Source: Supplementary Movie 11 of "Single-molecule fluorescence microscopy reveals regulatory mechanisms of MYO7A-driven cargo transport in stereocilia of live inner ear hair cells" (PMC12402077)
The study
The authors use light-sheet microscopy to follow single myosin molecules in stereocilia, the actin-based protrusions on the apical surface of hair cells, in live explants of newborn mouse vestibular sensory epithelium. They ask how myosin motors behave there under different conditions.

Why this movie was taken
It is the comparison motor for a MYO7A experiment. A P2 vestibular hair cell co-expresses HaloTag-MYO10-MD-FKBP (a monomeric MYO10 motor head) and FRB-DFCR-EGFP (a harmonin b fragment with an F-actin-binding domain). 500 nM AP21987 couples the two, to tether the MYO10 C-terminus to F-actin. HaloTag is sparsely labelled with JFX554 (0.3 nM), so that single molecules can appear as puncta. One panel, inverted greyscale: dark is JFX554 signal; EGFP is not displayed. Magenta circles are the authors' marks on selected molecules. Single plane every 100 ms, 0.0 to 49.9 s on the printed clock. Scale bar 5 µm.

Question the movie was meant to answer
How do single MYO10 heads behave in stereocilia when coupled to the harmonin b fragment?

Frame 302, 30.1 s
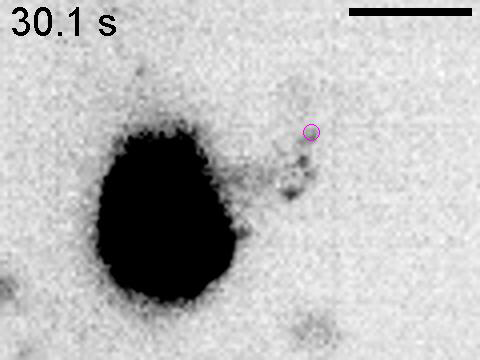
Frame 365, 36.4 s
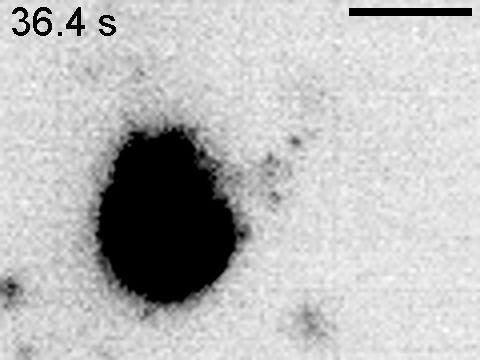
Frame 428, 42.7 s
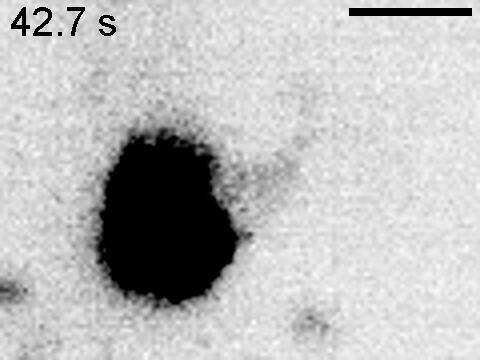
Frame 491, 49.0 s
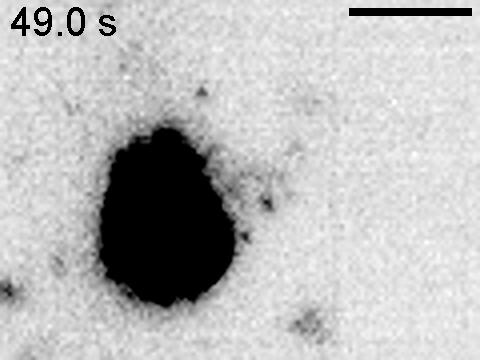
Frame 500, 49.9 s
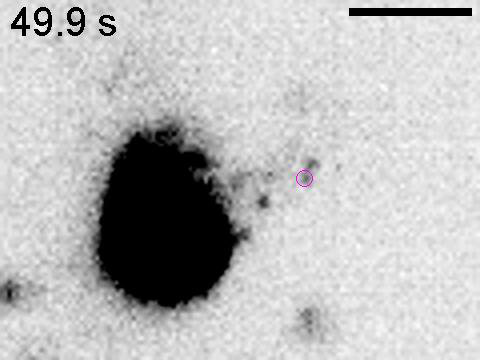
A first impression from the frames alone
A head that jumps about a micron between exposures still looks compact within exposures: hop-and-stick motion instead of smooth diffusion. Seen: the sampled views at 47.0, 48.4 and 49.0 s show a compact spot, and notes 10 and 11 record displacements of 1 µm or more between adjacent 100 ms exposures. Inference: 1 µm in 0.1 s would need a one-dimensional diffusion coefficient near 5 µm²/s if motion were continuous, and that should smear a molecule along the shaft during each exposure. A compact spot therefore suggests brief fast hops separated by stops on actin (motor or harmonin b fragment grip), or hand-off between different labelled heads. True streaks (37.3 to 37.7 s) exist as a contrast. The notes call this diffusion but do not address the compactness.

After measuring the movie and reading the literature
Jumping motor stays sharp, probably through brief illumination
In one track of one cell, a labelled motor protein that wanders up to 1.3 µm between images looks as sharp as when it is stationary; this fits ordinary diffusion lit for only a small part of each exposure better than random hop-and-stick motion, but the microscope's lighting time could not be checked.

What could not be tested comes first: the movies do not reveal how long each point is lit during an exposure, and the paper states only 100 ms per frame. The cause of the sharp spots is therefore inferred, and everything below rests on one track in one cell.

The observation is real. From frame 476 to 491 a single MYO10 head wanders along one stereocilium; before that, a second spot makes identity uncertain. It moves more than 0.2 µm along the shaft in 11 of 15 steps, but more than 1 µm in only one. At frame 491 it stops. Moving and still, it is equally sharp: 4.90 ± 0.42 px over 15 frames and 5.00 ± 0.54 px over 7. Diffusion through a fully lit exposure would smear it to about 7 px; none of 60 simulated tracks passed. The first reader was right that sharpness needs explaining, though D is about 1.2 µm²/s, not 5.

Random hop-and-stick does not fit well. Hops rare enough to keep spots sharp leave too many frames without movement; frequent hops split or broaden the spot. None of 60 tracks at 5 hops per second, and none of 40 each at 10 and 20, matched. More regular hopping was not simulated.

Brief illumination needs no special biology. Ordinary diffusion met width, movement and ghost criteria together in 21, 13 and 7 of 100 tracks when 2, 5 and 10% of the exposure was lit, and in none at 15%. Related diSPIMs sweep a thin beam to make the sheet; one sweep per exposure would give a few per cent. That this microscope ran so is an assumption.

Some measurements do not favour this reading. Flux was 20% lower while moving. Other spots in this movie widened slightly with step (rho 0.33, p 0.05), far less than full exposure predicts. Some faint shaft signals look elongated. Movies 8 and 9, without harmonin coupling, also show narrow spots at large linked steps, but crowding makes them weak support.

The authors treat back-and-forth movers as random motion and exclude them; Fig. 5f and Supplementary Fig. 5 cover directional movers. Mixed MYO10 diffusion and stalling is known in filopodia. The useful caution is narrow: in this track, sharpness is not evidence of binding. Sweep settings or 5-20 ms exposures would decide.

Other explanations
1. Hop-and-stick in a fully lit exposure (about 13%). For: sharp spots; the weak ghosts of 0.24-0.25. Against: for random Gaussian hops, 0 of 60 tracks at 5 hops/s met the criteria (8 of 60 passed width, 0 of 60 had enough moving steps, 12 of 58 passed the ghost test). At 10 and 20 hops/s, 0 of 40 each met width plus movement. The longer rerun at 10, 20 and 50 hops/s ran out of time. Only this hop scheme was tested; regular or frame-locked hops, non-Gaussian hop lengths, and hops combined with brief illumination were not.
2. Hand-off between different heads (about 10% for the 1.27 µm step, about 3% for the whole 476-491 track). For: two spots coexist up to frame 475; only 1 step is over 1 µm. Against: one spot of similar brightness on one line, present in every frame, none left behind. No two-colour test exists.
3. Continuous diffusion with full exposure: excluded for this track (0 of 60).
4. Drift or bundle motion (under 2%): the bundle and root spot do not jump with it; no duplicated frames.
5. Motor walking for the large steps (under 2%): steps go both ways and reach 12.7 µm/s, against the paper's 0.83 (coupled) and 1.78 µm/s (uncoupled).

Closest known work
PMC5077179 (opened, keyword passages), the nearest biology: single full-length MYO10 in HeLa filopodia with directed, stalled and diffusive phases; cytosolic D over 5 and membrane D about 0.2 µm²/s. Same: diffusion mixed with stalling in an actin protrusion. Differs: full-length GFP protein, TIRF, filopodia, no harmonin tether, no blur test. PMC5682293 (opened, keyword passages): scanned Gaussian-beam diSPIM; supplies the possible mechanism, no single-molecule blur analysis. PMC11100596 (source preprint, opened, keyword passages): adds nothing on blur. PMC5809147, Spot-On (not opened, abstract opening only): tracking bias and stroboscopic illumination. Left as new: only a rough D and one mobile-to-stuck switch in one stereocilium.

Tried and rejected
Free HaloTag (Movie 1) against actin (Movie 2) as moving and static width standards: no separation (one-frame HaloTag 7.39 px, n=176; persistent actin 7.43 px, n=341) because actin was crowded; no clean standard. Tip-shaft flux as a test of exposure time: inconclusive. First reader's D near 5 µm²/s: rests on one step; the track gives about 1.2. My earlier limit of 5% lit was too tight: 40 tracks gave 0 joint passes at 10% and 1 of 40 at 15% for width plus movement; 100 tracks gave 7 at 10% and 0 at 15%.

